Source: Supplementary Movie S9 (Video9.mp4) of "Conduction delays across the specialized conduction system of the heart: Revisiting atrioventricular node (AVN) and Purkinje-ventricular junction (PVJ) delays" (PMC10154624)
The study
The authors optically map electrical activity in perfused rabbit hearts, opened to expose the conduction system and inner ventricular surface. Hearts are stained with the voltage-sensitive dye di-4 ANEPPS and given blebbistatin to reduce motion. Purkinje fibres (PFs) are fast-conducting fibres that deliver the impulse to ventricular muscle.

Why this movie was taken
It shows the right ventricular apex, with its PF network, after one free-running PF branch was cut; a companion movie shows activation before the cut. Label: "After PF branch cut (Fig 6C)". Single panel; the mapped field is 4 mm × 4 mm. Purkinje recordings were made at 2,000 or 5,000 frames/s; which rate applies here, and the time between movie frames, are not stated. No clock or scale bar is visible in the supplied frames. The paper does not explain the red-orange colour scale; it may show tissue fluorescence with an overlaid activation signal. The cut site is not marked in the supplied frames.

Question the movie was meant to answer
With this branch cut, where and when does activation appear in the field, and what pattern does it follow?

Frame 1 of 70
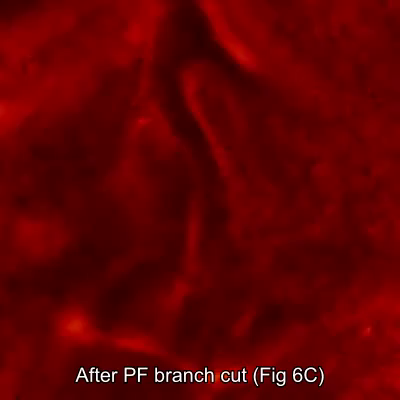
The endocardial wall of the right ventricular apex is probably at rest here, between beats or just before the impulse reaches it. Its brightness follows anatomy, with strand-like ridges, a dark forked cleft or shadow, and a bright spot joined to a thin strand near the lower edge, and no activation front can be picked out. One frame cannot prove rest, and that bright spot may simply be thicker or more heavily stained tissue.

Normally the impulse descends the right bundle branch into Purkinje fibres, whose sodium channels and gap junctions support fast conduction. Connective tissue largely insulates free-running fibres from the muscle, so they deliver current mainly at Purkinje–muscle junctions. There, a thin fibre must charge a large mass of coupled myocytes, which typically costs a few milliseconds. Some of the slender ridges here are probably Purkinje strands, but structure alone does not identify them.

Di-4 ANEPPS sits in the cell membranes and reports their depolarization, while blebbistatin inhibits myosin so that contraction does not mask it. With one branch cut, its downstream muscle must be excited another way: through remaining Purkinje links, or by slower spread between myocytes. The site and order of first activation should help tell these apart.

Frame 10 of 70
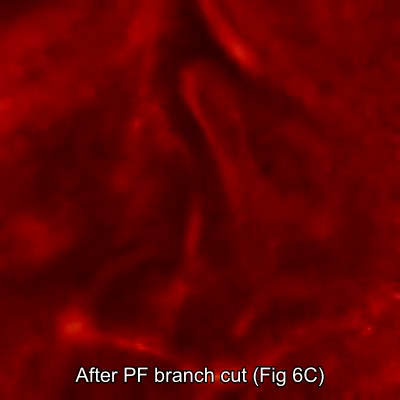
The apical muscle still gives no sign of being excited: no patch of tissue brightens and spreads across the field, so the impulse has probably not yet arrived. The spot and attached thread near the lower edge stay about equally bright throughout, which favours thick or heavily stained tissue over a site of early activation.

The ridge beside the upper cleft is also quiet. Its middle brightens very slightly while its outer end dims by a similar amount, and its average over these frames stays the same. Changes that small and that mixed are baseline flicker, not Purkinje firing.

In resting ventricular myocytes, inward-rectifier potassium channels hold the membrane near −80 to −90 mV, leaving sodium channels available for the next upstroke. A quiet baseline is what such cells would give. It cannot yet show whether cutting the branch delayed this region, because neither the time of the stimulus nor the frame interval is known.

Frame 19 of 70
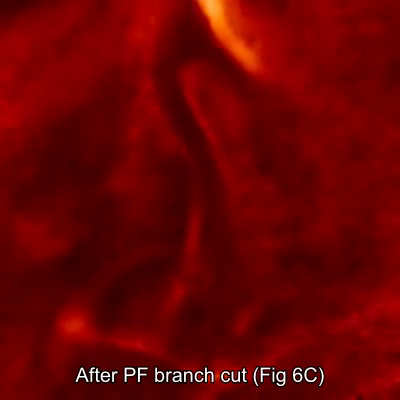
The impulse has now entered the field, and the first tissue to fire is the ridge beside the upper cleft. It holds steady until about frame 15, then brightens quickly, beginning at the end that leaves the field and reaching its inner end about two frames later. That order suggests depolarization arriving from outside the field and running toward the ridge's inner end, as sodium channels open and current passes through gap junctions.

The surrounding muscle has barely changed, so the ridge is probably a surviving Purkinje strand, electrically separate from the wall along most of its length; an insulated fibre can fire before the tissue beside it. An early-activated muscle ridge would also fit. The faint brightening just beyond its inner end could be the first muscle excited at a junction, or scattered light.

The central and lower strands stay unexcited. One may lie downstream of the cut, but they could also be muscle or simply later.

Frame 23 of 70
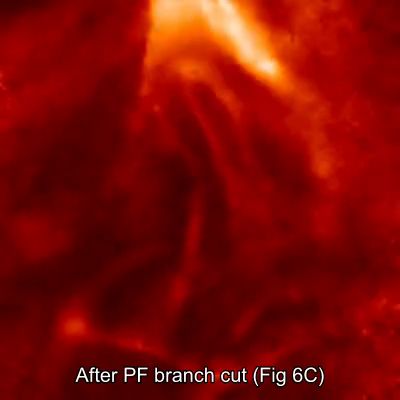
Excitation now reaches the apex by two routes. The ridge depolarizes further, and activity continues beyond its inner end as a narrow, curved path. That path creeps at first and then lengthens abruptly in the last step, so the earlier faint glow there was probably early activation rather than scattered light. Its narrowness suggests a Purkinje strand lying on the wall, or muscle conducting along its fibre axis. The late jump could mean a loaded junction has been overcome, or that weak signal has only just become visible.

A few frames after the ridge fired, the forked cleft beside it begins to depolarize at the field's edge. The cleft was the darkest tissue at rest, yet it brightens inward across its whole width, so it is excitable tissue rather than an empty gap. This front lies alongside the ridge and could have been started by it, or by another Purkinje supply outside the field. It stops sharply at the cleft's near margin; the wall beyond shows no response, which may mean poor coupling there or a processing limit.

The central and lower strands remain unexcited, as expected if the cut removed their direct supply, though they may simply be later.

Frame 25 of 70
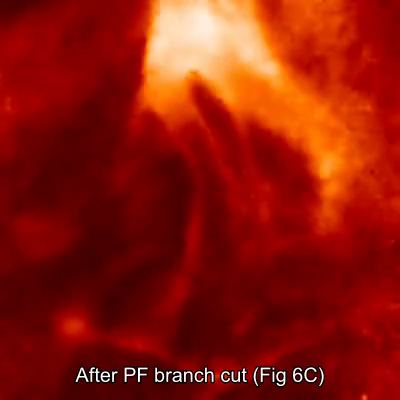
The two activation routes are now joining into one wave in the apical wall. The tissue between the ridge's path and the front in the cleft brightens from both sides until they form one continuous band. Where such waves meet they merge, because the tissue behind each is refractory, with its sodium channels still inactivated.

The path beyond the ridge no longer advances step by step: nearly a millimetre of it brightens together, then widens while its tip almost stalls. Ordinary spread between myocytes would show a moving front, so a fast strand, or a wave surfacing from deeper muscle all along the path, fits better. The widening suggests that muscle is being recruited on both sides.

The ridge is not firing as one simple unit. After a shoulder around frames 19 to 21, its middle climbs again in a second step, while its inner end has just peaked and begun to dim. Two steps at one place suggest two layers, probably a strand firing first and tissue beneath or beside it firing later, though light scattered from the bright cleft could add to the second step.

The slender strands and dark gaps just ahead remain largely unactivated, and the lower strands are quiet.

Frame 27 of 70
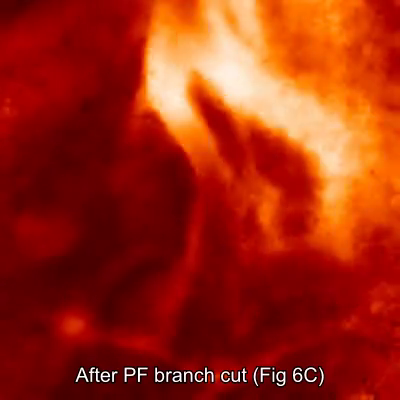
The apical wall is now being excited along several paths at once. The front in the dark cleft divides at the fork: one part runs down the near arm toward the apex, and the other joins the ridge's path in the far wall, where the merged band advances and spreads sideways into muscle.

Ahead of both, tissue among the slender central strands depolarizes as a separate patch, then lengthens toward the apex with only a faint link back to activated tissue. This qualifies my view that activation came only from one side. A thin Purkinje strand could be feeding a junction there, or a wave travelling deeper in the wall could be surfacing. The loop of central strands itself is still unexcited.

Tissue where the cleft first fired is already dimming, and the ridge's inner end has dipped further. Rabbit ventricular action potentials normally last well over 100 ms, so the display probably emphasizes the upstroke, and the dip marks the end of a first upstroke rather than repolarization, though the frame interval is unknown.

The wall beside the sharp border and the lower strands remain unexcited. Flecks brightening near the far edge are too patchy to call a second breakthrough.

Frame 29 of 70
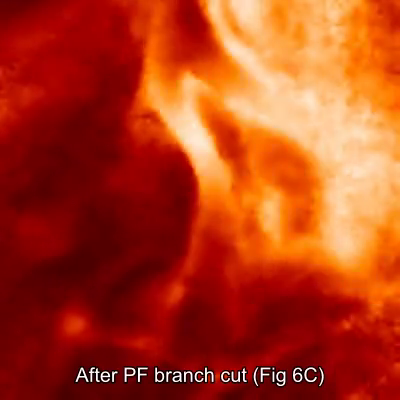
The wave in the far wall is now closing around and exciting the muscle it had bypassed. The central patch joins the advancing band along their apical edges, forming a ring, and the enclosed tissue then brightens almost throughout instead of behind one moving edge. Current probably converges on it from several sides, although excitation rising from deeper muscle or scattered light could contribute.

The near arm of the cleft conducts steadily toward the apex while the tissue behind it loses roughly half or more of its signal within a few frames of peaking. This strengthens the idea that the display emphasizes the upstroke. The ridge's inner end does the opposite and brightens a second time, about six frames after its first peak, as the far wall beside it fires. A strand overlying later-firing muscle would give such a double upstroke; scattered light from the wall is the alternative.

A small spot on the strand along the border brightens ahead of that front, across two successive frames. It could be Purkinje conduction or a local junction, but it needs follow-up. Faint brightening at the near wall's outer edge may mark another incoming wave; most of that wall is still unexcited.

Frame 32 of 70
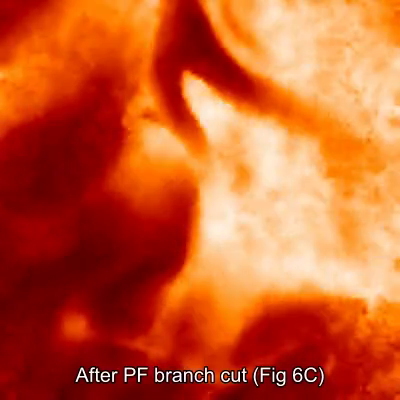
The near wall, largely bypassed until now, is being excited from two places. Beside the cleft's near arm, next to a small dark notch, muscle brightens progressively and spreads outward and toward the apex. It fires only about three to four frames after the cleft beside it, whereas the margin nearer the ridge lags by eight or nine. Separately, the incoming wave suspected at the outer edge becomes a broad diagonal band, with unexcited muscle still between the two. Lower down, the near wall stays quiet right beside fully activated tissue. A processing limit therefore looks less likely as the cause of the sharp border; poor coupling or a gap between tissue layers probably confines current there, with a bridge or Purkinje junction near the notch.

Across the cleft, the enclosed muscle fills almost completely and the front advances apically. A narrow tongue leads it before broadening, as expected for a strand or fast conduction along fibres. The early spot on the strand along the border persists and brightens until the main wave joins it, supporting true local activation. The pocket beyond the front remains unexcited.

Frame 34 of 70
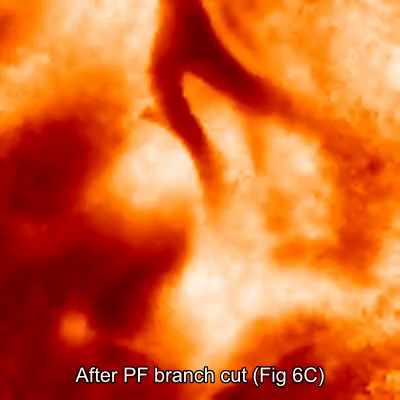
The near wall's two waves are now merging, and the muscle between them is being squeezed into a shrinking unexcited pocket. The patch beside the notch brightens steeply and spreads apically and outward, while the outer-edge front moves inward; they link first near the notch. The lower near wall is recruited along the sharp border from the notch end, rather than across it from the long-active tissue beyond. This strengthens the case for poor coupling there and for a local entry point near the notch, though a Purkinje junction and a muscle bridge remain indistinguishable.

Across the cleft, the main wave floods the lower strand region and enters the pocket beyond it, brightening inward from its margin. Behind it, a dim wake lengthens down the cleft's near arm toward the apex, and curved bands fade within the far wall. Roughly, earlier-activated tissue dims first, again suggesting an upstroke-weighted display rather than full repolarization. The small bright spot and its thread hardly change.

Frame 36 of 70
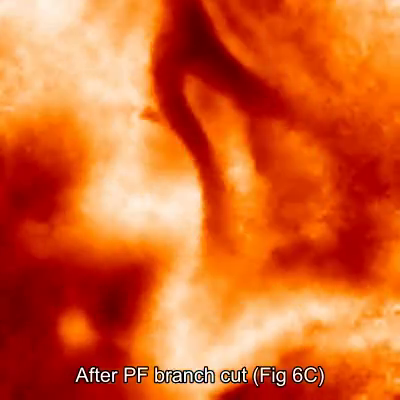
The near wall's two waves have joined into one broad front, leaving unexcited muscle as a shrinking outer pocket and the apical part of that wall. The muscle just below the notch, the first there to fire, is already dimming while brightness moves apically and outward. That wake supports a local entry point near the notch, though not its identity.

Farther apically, the near-wall wave meets the main wave where the sharp border ends, and their shared front also creeps outward from the main wave's side. Coupling across this boundary therefore seems better toward the apex, where myocytes probably pass current directly. A faint patch brightens in the pocket beside the front; it could be early local activation or scattered light.

Across the cleft, most of the ring of muscle dims as a narrowing bright band sweeps into the apical pocket, so depolarization is still spreading. The small spot brightens slightly, too little to call firing.

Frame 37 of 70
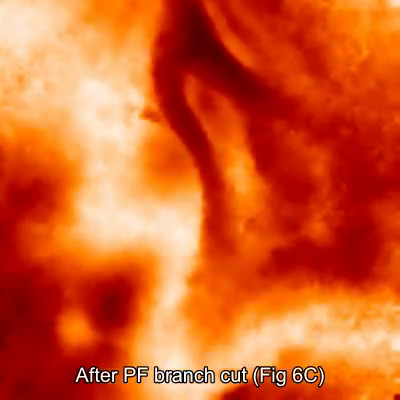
Depolarization is closing in on the last resting muscle of the near wall. Its outer pocket shrinks from the notch side and from the outer-edge front, while the patch beside it brightens and joins the advancing front. That progression makes true activation likelier than scattered light alone, though an early local entry point remains unproven.

Toward the apex, the near-wall front and the main wave encroach on the dark muscle above the small spot from two adjoining sides. Cells there probably receive current from both, which should help bring them to threshold. A faint brighter strip now divides this muscle above the spot, but the spot itself hardly changes, so I would not infer Purkinje conduction.

The wake below the notch widens and darkens, and dimming also spreads through the main wave's junction region just beyond the cleft. Across the cleft, the bright band in the apical pocket narrows from behind. Activation is therefore finishing in the far wall while the outer apical near wall still waits.

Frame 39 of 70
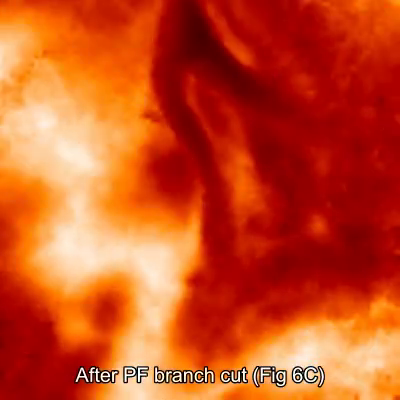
The last resting muscle of the near wall is being recruited by one front moving apically and outward. Its outer pocket loses its dark core and brightens almost throughout, as expected when current converges from several sides, with some scattered light possible. The faint strip above the small spot brightens and joins the front to it, so the muscle beside the spot looks like an enclosed island that shrinks and brightens. Part of that enclosure is only apparent, because the spot and its thread were brighter than their surroundings even at rest. The spot itself barely changes as activity nears it, which argues against it being an early Purkinje breakthrough.

Dimming from the notch now spreads across the muscle there, and the junction region beyond the cleft darkens apically, separating the near-wall front from the far-wall band. That band moves on and fills the dark patch at the apical edge. Neither band turns back into its wake, consistent with refractory muscle behind it. The outermost apical near wall is still unexcited, making it the latest tissue so far.

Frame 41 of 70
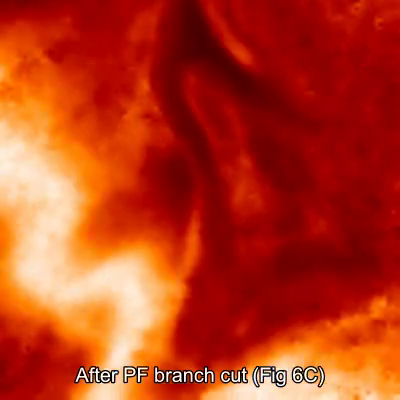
The near wall's last muscle is still being recruited, but dimming now sweeps in behind faster than the front advances. What is left is a bent band through the late-firing outer muscle and the apical wall. Dimming spreads both from beside the notch and from the outer edge where the other wave entered, so the wake follows both entry points and supports two sources feeding this wall.

The muscle beside the small spot loses its dark core and fills almost evenly, as quickly as other near-wall muscle. It lies where the notch wave and the main wave converge, and it fires in turn behind them, so no local conduction block is needed to explain it. The spot simply blends into the activated muscle. Beyond it, the front creeps outward, and the outermost apical muscle brightens only patchily. Its late recruitment could reflect conduction across fibres, weak coupling or depth.

A sliver along the sharp border stays brighter than the muscle beside it. It was already the brighter strand at rest, so much of this is anatomy rather than late activation. Across the cleft, the far-wall band recedes toward the apical edge, and no new breakthrough appears in its wake.

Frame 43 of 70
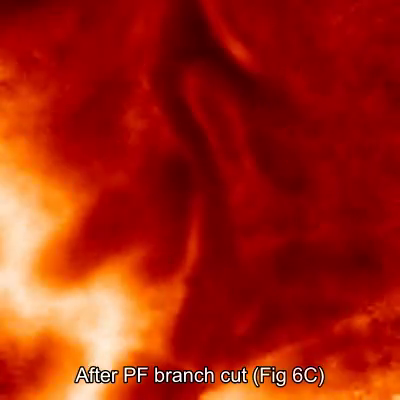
The activation sequence is ending in most of this field, while the near wall's outer apical corner is still being recruited. Its quiet muscle shrinks as the front creeps outward and apically, more gradually than the wake advances behind it. The muscle beside the small spot now reaches its peak and joins the brightest part of the band, about a frame before the spot and a few frames before the corner. It therefore takes its place in one outward sequence.

The wake from the notch cuts a deep wedge into the band, leaving a lagging lobe near the sharp border that also fades. Uneven dimming probably reflects local differences in upstroke timing or depth more than repolarization. The sliver on the border dims toward its resting brightness, as a structurally bright strand would.

Across the cleft, the far-wall band breaks into weak patches and withdraws toward the apical edge, and the dark gap between it and the near-wall band widens. Neither wake re-excites, consistent with refractory muscle, so the last-firing tissue in view remains the near wall's outer apical corner.

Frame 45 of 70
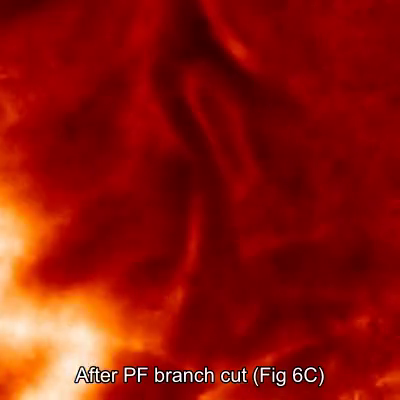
The near wall's outer apical corner is now firing, so the wave is nearly finished with the tissue in view. The corner's dark muscle brightens steadily over both steps until only a dimmer core remains, while the brightest activity shifts outward and apically toward the field's edges. These cells probably receive current along the longest route from either entry point, with weak coupling or conduction across fibres possibly adding delay.

The wake follows closely. The lobe by the sharp border fades, the notch wedge widens outward, and the outer edge dims from the earlier entry side toward the apex. The sliver on the border dims only slightly; like the similarly persistent ridge by the upper cleft, it owes much of its brightness to resting fluorescence.

Across the cleft, only thin streaks and flecks remain at the apical margin. No new breakthrough or re-entry appears, consistent with a single orderly activation despite the cut.

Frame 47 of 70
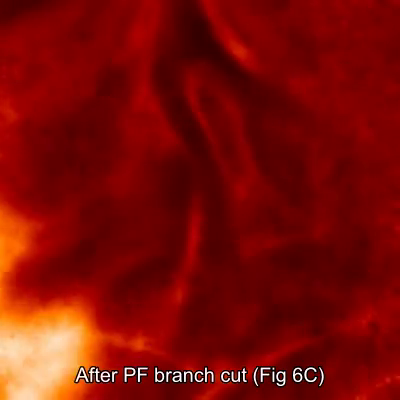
The outer apical corner of the near wall completes its activation: its last dim core fills, leaving the corner almost evenly bright, so no clearly unexcited muscle remains in view. Such even filling fits the last myocytes receiving current from several sides, though upstrokes at different depths and scattered light could blur a front.

The wake now advances apically and outward into this corner. The outer-edge patch dims steeply over both steps and is left joined to the corner only by a faint margin. That muscle fired earlier, so the dimming still follows activation order.

As the wave leaves the inner tissue, the thread stands out again much as it did at rest, so its contrast is mostly structural. The small spot is still part of the active corner, past its peak but far brighter than at rest. The border sliver fades slightly further but persists, also mainly as anatomy. Across the cleft, only thin strands stay visible at the apical margin, and no tissue re-excites.

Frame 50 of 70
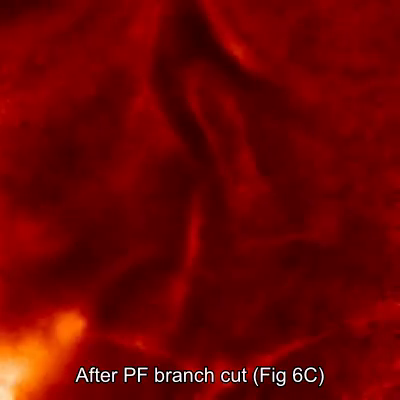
The apical muscle is finishing its visible activation signal, with the last of it withdrawing into the near wall's extreme outer apical corner. The outer-edge patch loses most of its signal within two frames and is close to its resting brightness by the end. The corner's outermost muscle reaches its own peak only at about frame 49, while the active area narrows from its basal and inner sides into a slanting band, brightest where it leaves the field. This suggests that the wave is passing out of view there rather than ending, although a late local upstroke in the corner is also possible.

The small lobe left at the band's inner end is the bright spot at the end of the thread. It dims more slowly than the muscle around it, which would suit thick or heavily stained tissue whose optical signal sums cells at several depths. The neighbouring muscle that filled just before it is already back at rest. A Purkinje source is unlikely this late, with no spread away from it.

The wall already passed by the wave stays quiet, so there is still no sign of re-entry.

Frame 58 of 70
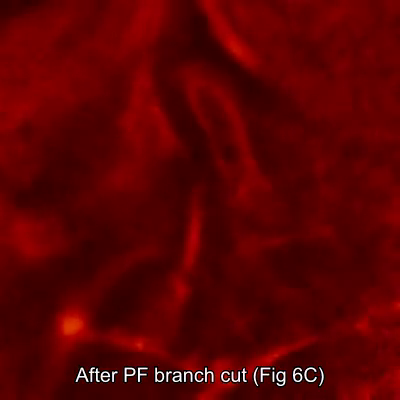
The wave has now left the field, and the apical wall no longer shows any activation signal. The last active muscle, in the near wall's outer apical corner, loses its signal quickly, from the inner side outward, until only a trace remains where the tissue leaves view; then that goes too. This order supports the wave passing out of the field rather than ending in a late local upstroke.

The spot with its attached thread remains, dimming as the corner empties and then holding nearly steady, a little brighter than before the wave. Its lasting contrast is structural.

The membranes are probably still depolarized. From the ridge's first rise to the upstroke of the extreme corner took about 30 frames; if each movie frame is one camera frame, that is roughly 6–15 ms, far less than a rabbit ventricular action potential. The dark wall would then mean that upstrokes are over, not that the cells have repolarized. Nothing re-excites, as expected of refractory muscle.

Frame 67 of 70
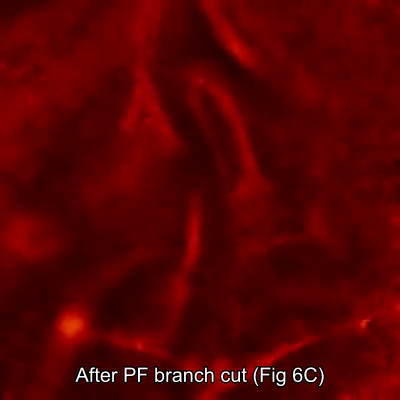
The apical wall stays electrically quiet after the wave's passage: no second front enters and no muscle re-excites, so one impulse probably produced the whole sequence. Its myocytes are presumably in their plateau, with calcium current holding them depolarized and sodium channels inactivated, though this upstroke-weighted display cannot confirm that.

The one local change is at the outer end of the far wall's lower strand, where a tiny point brightens over several frames and then fades slightly. Nothing spreads from it, along the strand or into the muscle. Refractory tissue could block such spread, but a stationary point looks more like residual motion or processing of bright tissue than Purkinje firing. It lies almost 2 mm from the spot that fired early on the strand along the border, so it does not bear on that event.

Despite the cut, all the muscle clearly in view appears to have been excited, through several entry points and then muscle spread. Whether the cut delayed or rerouted it needs the pre-cut movie.

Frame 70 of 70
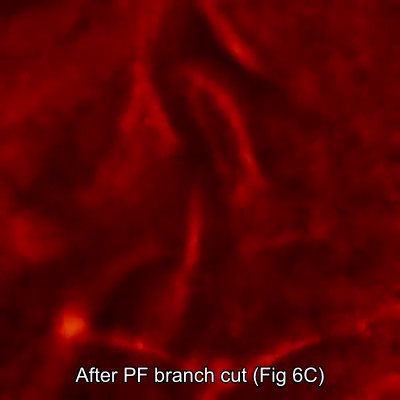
The apical wall ends the movie electrically quiet, with no new front and no re-excitation. The tiny point on the far wall's lower strand fades back to the strand's own brightness without anything spreading from it, as residual motion or processing would produce; a Purkinje discharge there now looks unlikely. Small changes along the central strands and in the far wall are no larger than the flicker between neighbouring frames.

This quiet shows only that no further upstroke followed within the recording. The myocytes are probably still in their plateau, so recovery and any later re-entry lie beyond what it can test.

With the branch cut, activation began at the ridge by the upper cleft, spread through the far wall, and reached the near wall's outer apical corner last. That late corner may have lost its direct Purkinje supply, but it could also fire last in the intact heart; only the companion movie can separate these.

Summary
An impulse normally descends fast Purkinje fibres and excites ventricular muscle at junctions, where a thin fibre must charge many coupled myocytes. Muscle then carries the wave onward through sodium current and gap junctions. No activation is evident through frame 10. The ridge beside the forked cleft fires first (frames 16–19), then a broad front enters the cleft itself (21–23); the two merge at frame 25. The wave runs down both sides of the fork (frame 27), fills the bypassed central muscle (29–32), and crosses the far wall. The near wall is excited from beside the notch and from its outer edge (29–36). Its outer apical corner fires last (half-risen by 45–46, peaking as late as 49), and no signal remains by frame 58. Nothing re-excites through frame 70.

Each site stays bright for only about 5–7 frames, so the display probably emphasizes upstrokes, not repolarization. If movie frames are camera frames, first to last upstroke took about 30 frames, or 6–15 ms. The near-wall front moves about 0.17 mm per frame, and activity along the ridge and cleft about 0.3 mm per frame. "Apical" directions are my assumption, as the apex is unmarked.

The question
Partly answered. With the branch cut, activation appears first at the ridge and then as a broad front within the adjoining cleft (frames 16–23). The two join and spread through the far wall (25–32). The near wall follows from two entry sites (29–36), and its outer apical corner is last (45–49). The pattern is therefore several entries followed by merging waves, with late tissue reached mainly by spread from neighbours. The order is clear, but timing is only relative, because neither the stimulus nor the frame interval is given. The sources feeding each entry are unidentified. Whether the cut delayed or rerouted activation cannot be judged without the pre-cut movie.

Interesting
First, the ridge's inner end fires twice: it peaks at frame 24, dips, and peaks again near frame 30 as the far wall beside it fires. This fits a Purkinje strand over muscle excited later. The gap would be 1.2–3 ms, shorter than the 5–8 ms anterograde junction delay used in a rabbit model (PMC12089142). Confidence is high for the double rise, low for the cause, as light scattered from the wall could add the second peak. A microelectrode in the ridge with another in the muscle below would test it.

Second, near-wall muscle stays unexcited right beside active tissue, and is then entered beside the notch (frames 27–34). The lag across this border is 8–9 frames near the ridge, about 3.5 at the notch and mostly 4–5 below it. This suggests poor coupling along the border, with a local bridge or Purkinje junction. Confidence is high for the delay, low for the mechanism. Microelectrodes at the notch could seek a Purkinje spike before the muscle upstroke; a small lesion there should delay this wall.

Third, the forked cleft, dark at rest, carries early and relatively fast activation (frames 22–31). It is probably excitable tissue rather than a gap, perhaps a branching Purkinje bundle or weakly stained muscle. Confidence is fairly high for early activity, low for identity. Contactin-2 or connexin-40 staining, registered to the map, would test this.

